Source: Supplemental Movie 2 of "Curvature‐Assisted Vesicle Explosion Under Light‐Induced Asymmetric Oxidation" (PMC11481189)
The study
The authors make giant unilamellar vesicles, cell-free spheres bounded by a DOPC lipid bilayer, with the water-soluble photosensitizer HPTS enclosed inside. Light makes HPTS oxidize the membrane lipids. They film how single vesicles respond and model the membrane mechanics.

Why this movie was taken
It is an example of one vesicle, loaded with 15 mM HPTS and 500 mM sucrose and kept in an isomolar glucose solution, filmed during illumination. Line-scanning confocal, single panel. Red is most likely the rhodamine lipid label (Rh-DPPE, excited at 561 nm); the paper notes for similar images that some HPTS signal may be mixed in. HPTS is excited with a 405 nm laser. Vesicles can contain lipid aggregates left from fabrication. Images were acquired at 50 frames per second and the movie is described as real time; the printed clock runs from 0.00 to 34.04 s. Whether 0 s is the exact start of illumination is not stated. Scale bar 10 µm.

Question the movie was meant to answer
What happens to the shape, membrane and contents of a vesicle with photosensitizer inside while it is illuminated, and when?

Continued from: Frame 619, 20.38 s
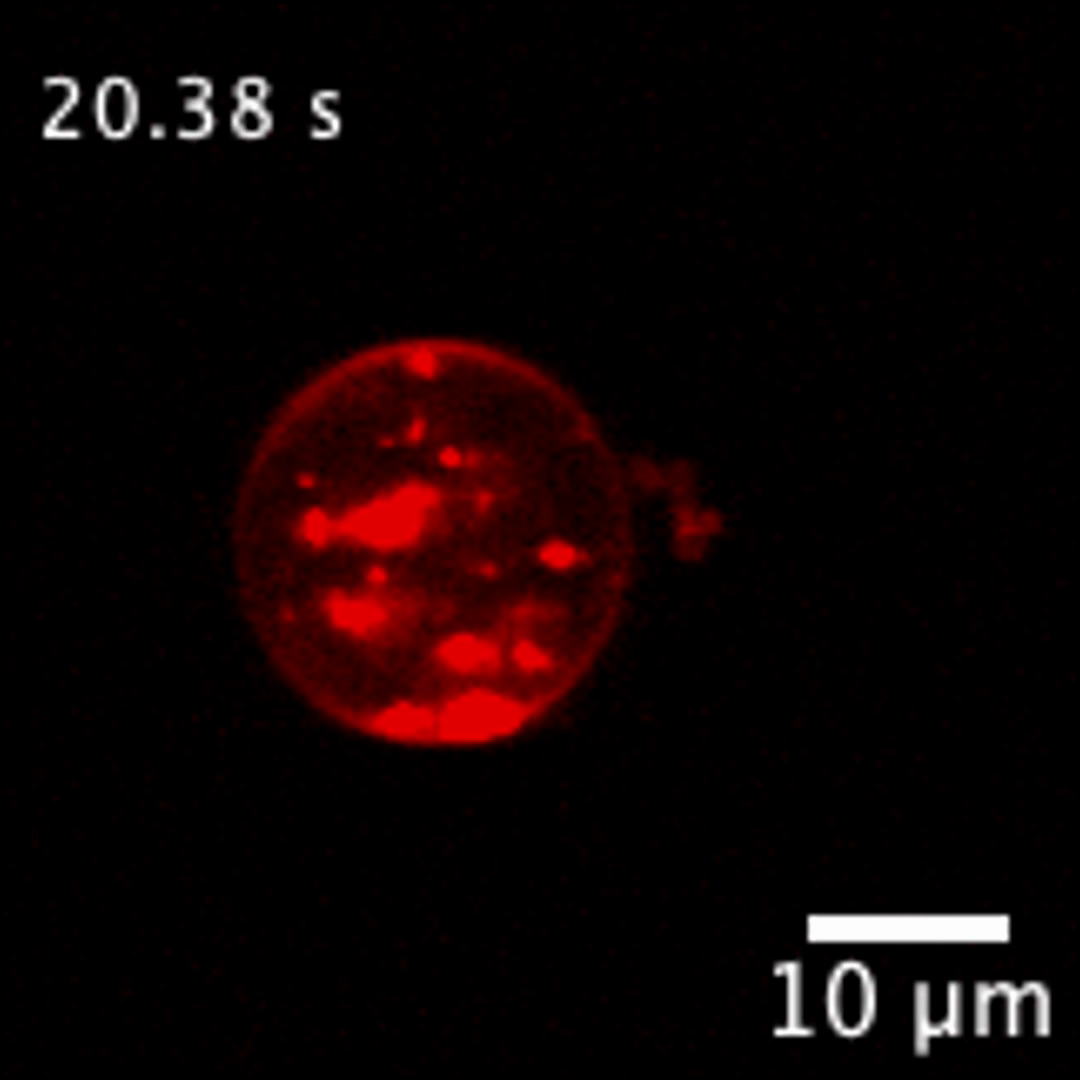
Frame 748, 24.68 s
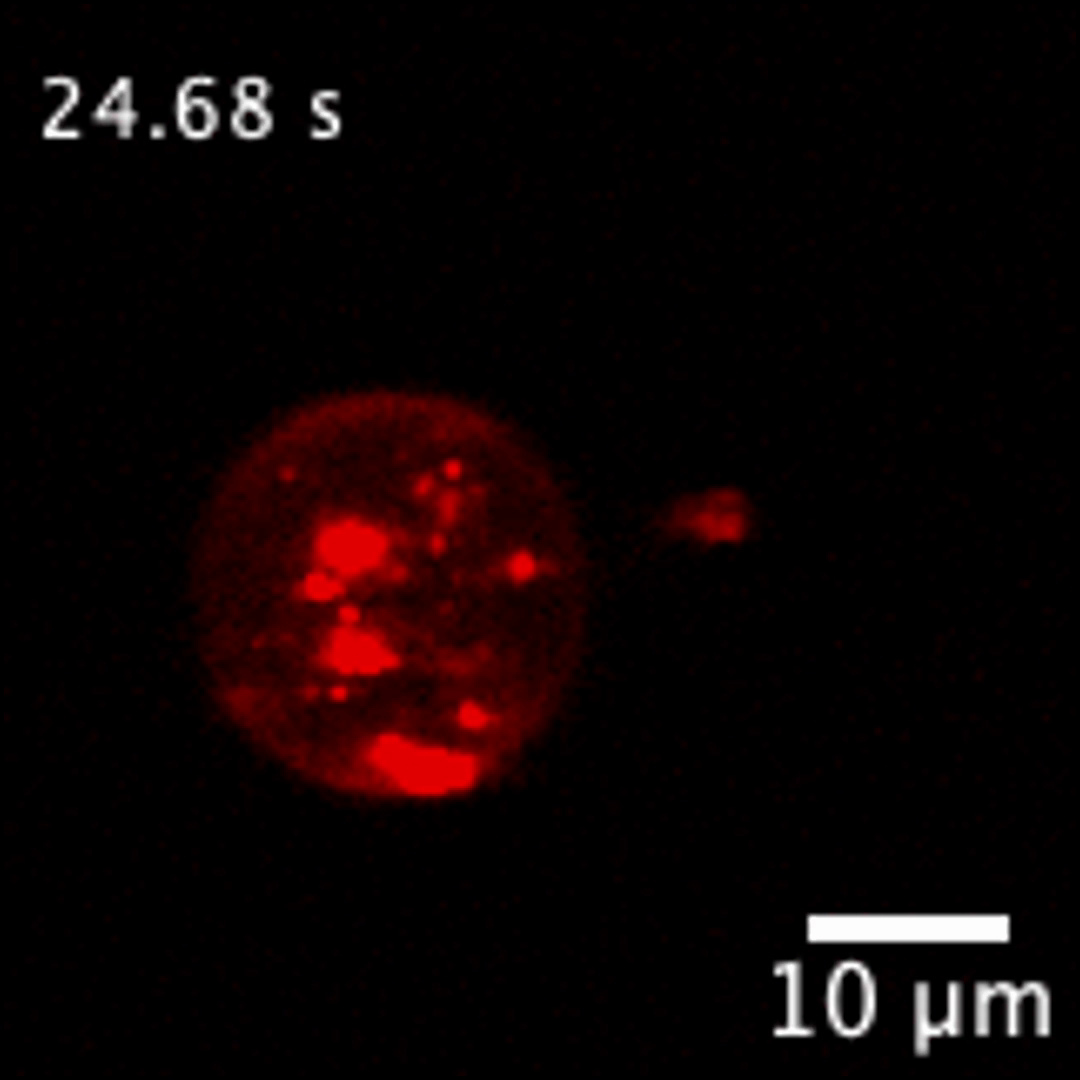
The protrusion gathers into a clump while the body moves away from it, and the membrane joining them becomes too faint to follow. A gap opens beside the rim by 22.50 s and widens to about 4 µm by 24.68 s. A weak line of signal still bridges the gap near 23.4-24.1 s, well above the level beside it, and then fades, so a thin connection probably survives at first and later thins further or leaves the optical section; pinch-off is not shown. The vesicle drifts about 3.5 µm while the protrusion moves only about 1 µm, so most of the widening comes from the body moving away rather than from active growth. Any link must be thin and slack enough not to pull the protrusion along fully.

The protrusion becomes a brighter clump about 4–5 µm long, probably folded tubule, though refocusing contributes. Its compaction argues against tube under strong tension. Shedding of so thin a tube would remove only a little area, and the vesicle keeps its size and near-spherical shape. Rim fading at 21.78 s partly reverses, so it and the similar later fading suggest focal movement rather than rupture. Large lipid aggregates persist.

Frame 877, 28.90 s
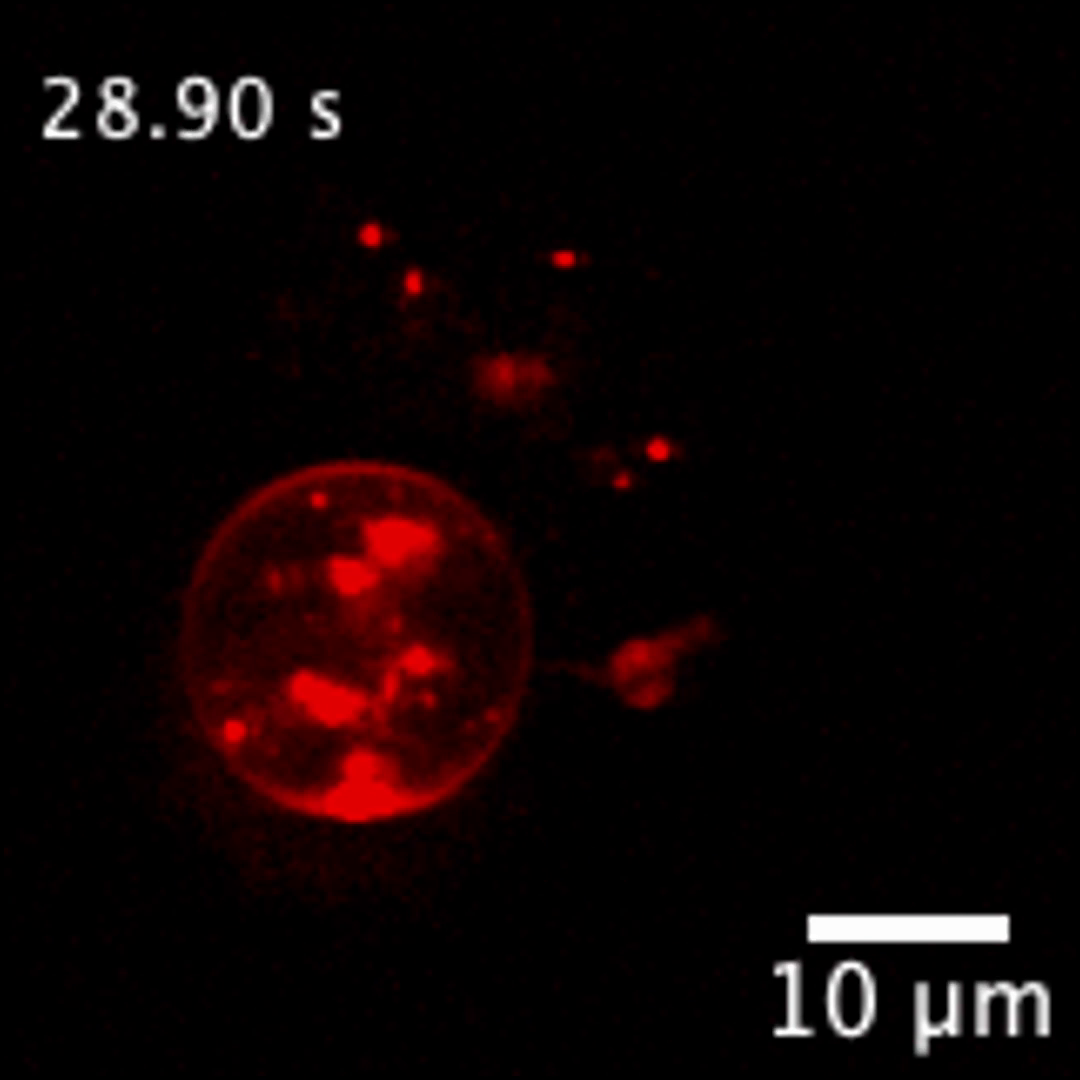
A pore opens in the membrane and the vesicle ejects part of its contents, then survives as a smaller sphere. No lipid lies outside at 25.66 s; by 25.74 s the contour beside the authors' pore mark has pulled in by about 2 µm and the first lipid aggregate is outside. Ejected lipid builds up until about 26.0 s and the body narrows in the same interval, so the main outflow lasts roughly 0.3 s. Pores in osmotically tense vesicles last 0.3-0.5 s and reseal after partial release (PMC4197780). The blurred rim hides the pore edges and the moment of closure. The body is briefly oval, then round with a continuous rim by about 28.0 s.

The diameter falls from about 20 to 17.6 µm with the rim in sharp focus, implying roughly 30% volume and 20% area loss. Elastic recoil could supply only a few percent of that area, so the rest probably left as expelled lipid, folds or tubules. A diffuse glow, absent earlier, now lies beside the body opposite the pore, so some labelled membrane may sit just outside the optical section. Pore opening implies tension, or bilayer weakened by oxidation; osmotic influx and chain cleavage remain possible causes.

A thin strand about 4 µm long joins the protrusion to the body. Its rounded, bud-like part, about 3.5 µm wide, could hold about 3% of the vesicle's area: little of what is missing, but comparable to the stretch that ruptures a bilayer if that area was withdrawn before the pore.

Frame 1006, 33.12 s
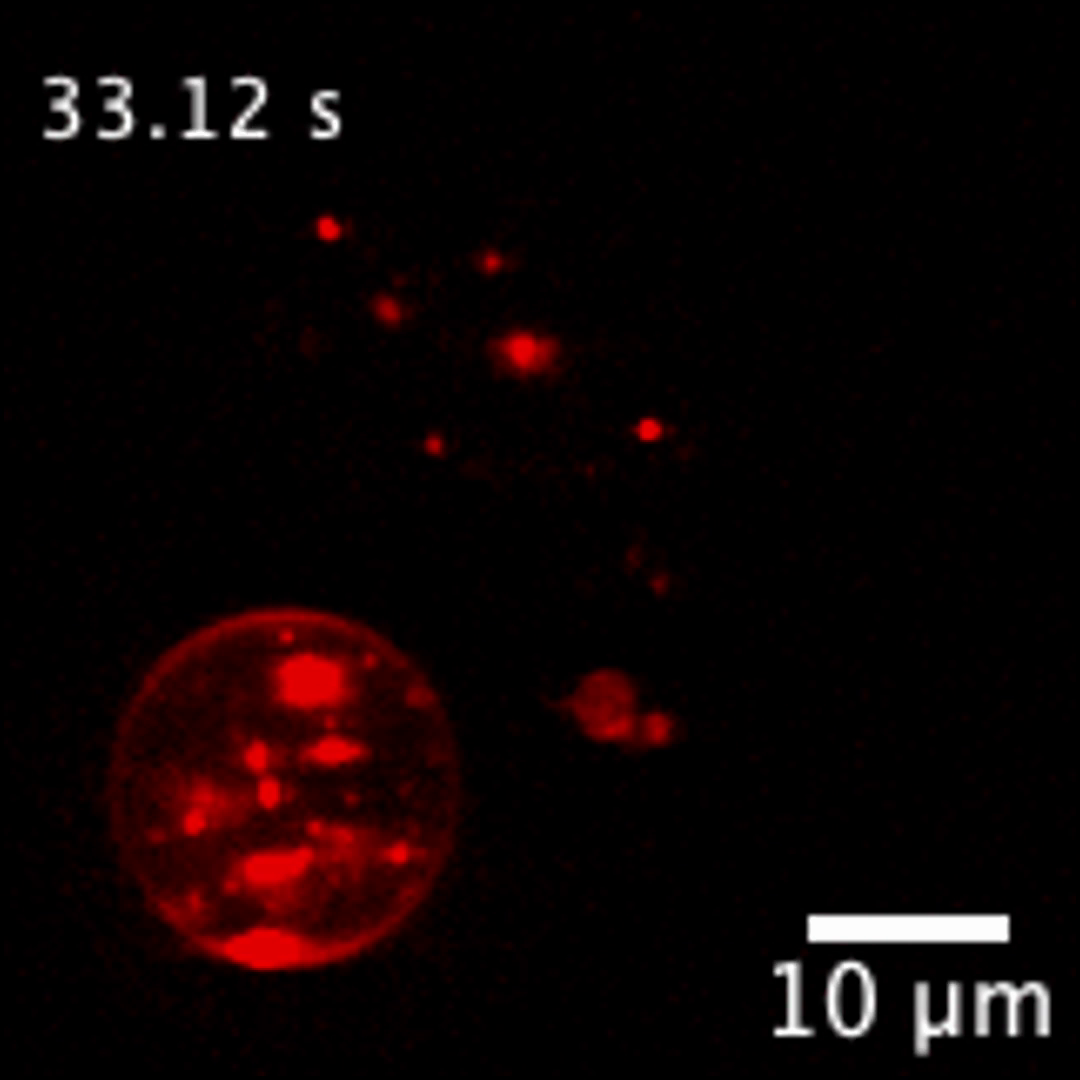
The resealed membrane is holding while the bud detaches from it. The vesicle's diameter stays near 17.6 µm within about 1% over 4 s, with no second pore, regrowth or further ejection, so the area loss is lasting and any continuing osmotic flow must be slow. Small-solute leakage could continue unseen.

The body drifts about 8 µm, and until about 31.8 s the bud follows it at more than half its speed through a strand that stays near 4 µm long, while the free expelled lipid barely follows. The strand is therefore a real mechanical link that transmits pull. Around 31.9 s its signal disappears next to the rim; its free end then shortens toward the bud, leaving a stub by 33.12 s, and the bud stops following the body. Rim and bud both remain in focus, so scission near the vesicle end is the best reading, with tension from the moving body a likely contributor.

The bud's elongated tail shortens into a smaller bead, a pearling-like change that tension or curvature could drive. The diffuse glow beside the body weakens. Lipid aggregates keep rearranging inside; one stays flattened against the membrane, suggesting adhesion but not demonstrating absorption into the bilayer.

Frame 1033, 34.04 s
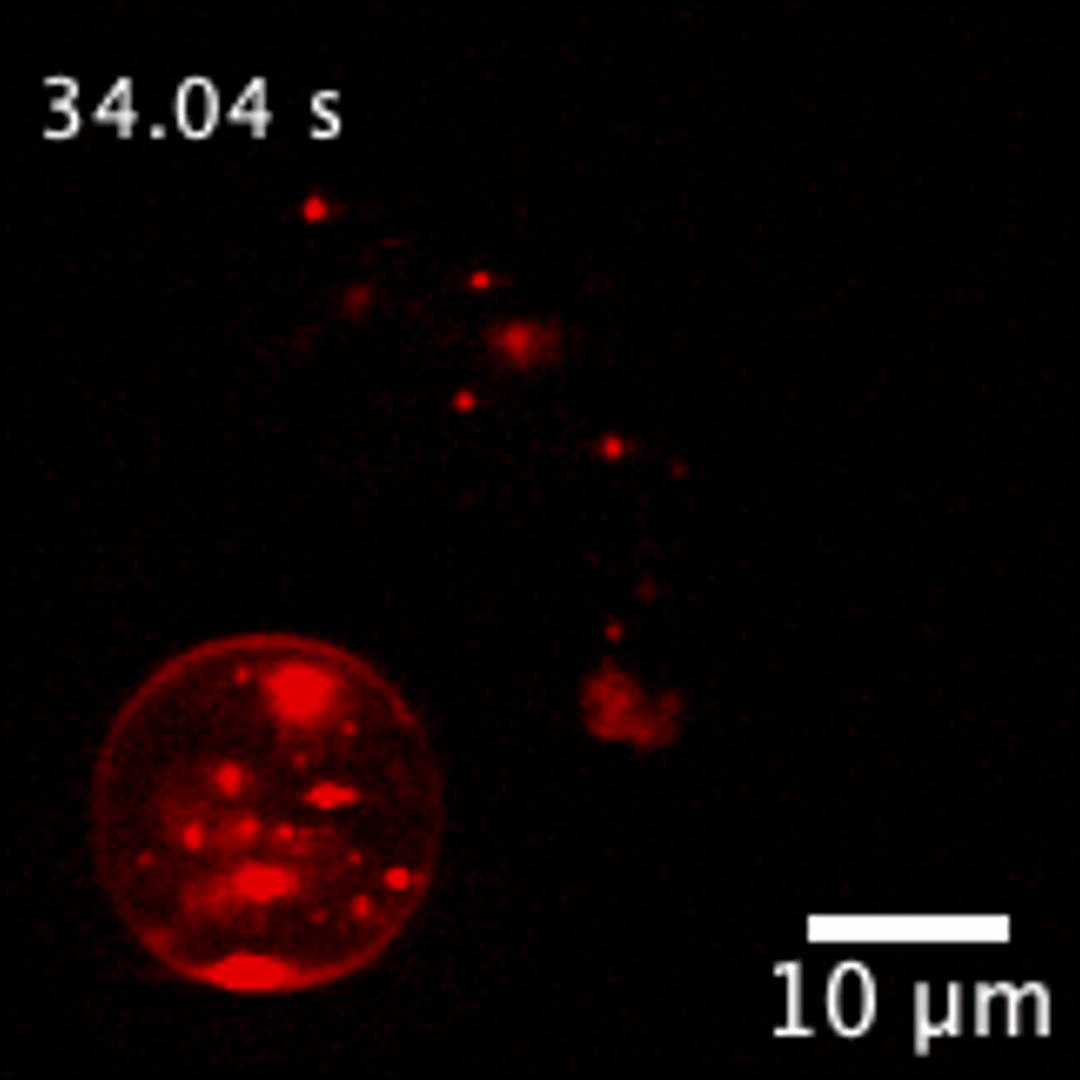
The vesicle ends the movie as a closed, stable sphere, so its membrane has stayed visibly sealed for about 6 s. Its diameter remains near 17.6 µm, with no second pore or measurable regrowth, though slow leakage of small solutes would not show. It drifts another 1.5 µm away from the expelled lipid. Motion in water at this scale stops almost at once without a force, and the vesicle was already drifting the same way before the pore, so this is not recoil from the ejection. A uniform flow would also carry the free lipid, which hardly follows, so the force probably acts on the body itself, perhaps the weight of its sucrose on a slight slope, or a flow confined to its depth.

The detached bud is left behind as the gap to the body keeps widening. It loses its stub and round outline by about 33.6 s, and its bead is no longer distinct from an irregular, lobed clump, as expected for slack membrane no longer held by a strand, although a tilted section could look similar. The expelled aggregates move 1-3 µm in differing directions, as expected for Brownian motion of small free particles. Inside, loose aggregates keep shuffling while one remains flattened against the membrane, so unused lipid persists.

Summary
A DOPC bilayer, closed and nearly inelastic in area, enclosed sucrose, HPTS and lipid aggregates. Illuminated HPTS is expected to oxidize the oleoyl chains, changing lipid area, curvature and permeability, but oxidation itself was not measured. The lumen saturated by 0.06 s, probably as HPTS was excited. The outline showed no deformation beyond fading glare during the first seconds, and from about 5 s the lumen dimmed, probably mainly by photobleaching, while the vesicle stayed near 20 µm. A small outward bud appeared at 10.48 s, slid along the membrane and was probably reabsorbed by 11.4 s. An outward tubule appeared at 14.58 s, reached about 7 µm by 18.28 s, then crumpled into a clump. Some membrane was therefore slack or curved enough to leave the sphere, unless the tubule moved in from outside the optical section. Between 25.66 and 25.74 s a pore opened, and lipid aggregates, presumably with lumenal fluid, left within about 0.3 s. The membrane was visibly closed by about 28.0 s around a 17.6 µm sphere, about 30% smaller in volume and 20% in area. A strand still tied the bud to this sphere until about 31.9 s, when it probably broke; the sphere remained stable to 34.04 s.

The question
The movie answers this partly. The sequence is clear: a closed sphere, a transient bud (10.48-11.4 s), an outward tubule (from 14.58 s), a pore with ejection and abrupt shrinkage (25.66-26.0 s), then a closed, smaller sphere (28.0-34.04 s) whose bud detaches. Aggregates outside, together with lasting size loss, show that contents escaped without destroying the vesicle. The pore's edges and exact closing time are not resolved. A second vesicle in the same study also put out tubules before it opened, but it was destroyed, so the order repeats while the outcome varies. The mechanism remains open: without a dye-free or dark control the movie cannot establish that oxidation caused these changes, tension was not measured, and slow HPTS leakage cannot be separated from bleaching. Exact delays from illumination are also uncertain because its start is inferred.

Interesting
First, about 20% of the membrane area disappeared around the pore event, far more than elastic recoil allows. Lipid probably left as fragments, tubules or aggregates, and a diffuse glow beside the body suggests some lay outside the optical section. The shrinkage is well supported, but the destination of the lipid is not; fast volumetric imaging with lipid quantification could trace it.

Second, the bud and tubule grew outward although HPTS was inside. Oxidant may reach both leaflets, or sugar asymmetry may favour outward curvature, as it can in other vesicles (PMC6096984); I hold either explanation loosely. Placing HPTS outside, matching sugars across the membrane, and adding a singlet-oxygen quencher would distinguish them.

Third, the vesicle porated after showing apparently slack membrane. Drawing membrane into the protrusion at fixed volume could itself raise tension: the bud seen afterwards could hold about 3% of the area, close to the stretch a bilayer survives (PMC8564416). Osmotic influx or an oxidation-lowered rupture threshold could contribute. The order is well supported, the cause is not. Tension probes or micropipette aspiration, an impermeant tracer and varied external osmolarity could test this.

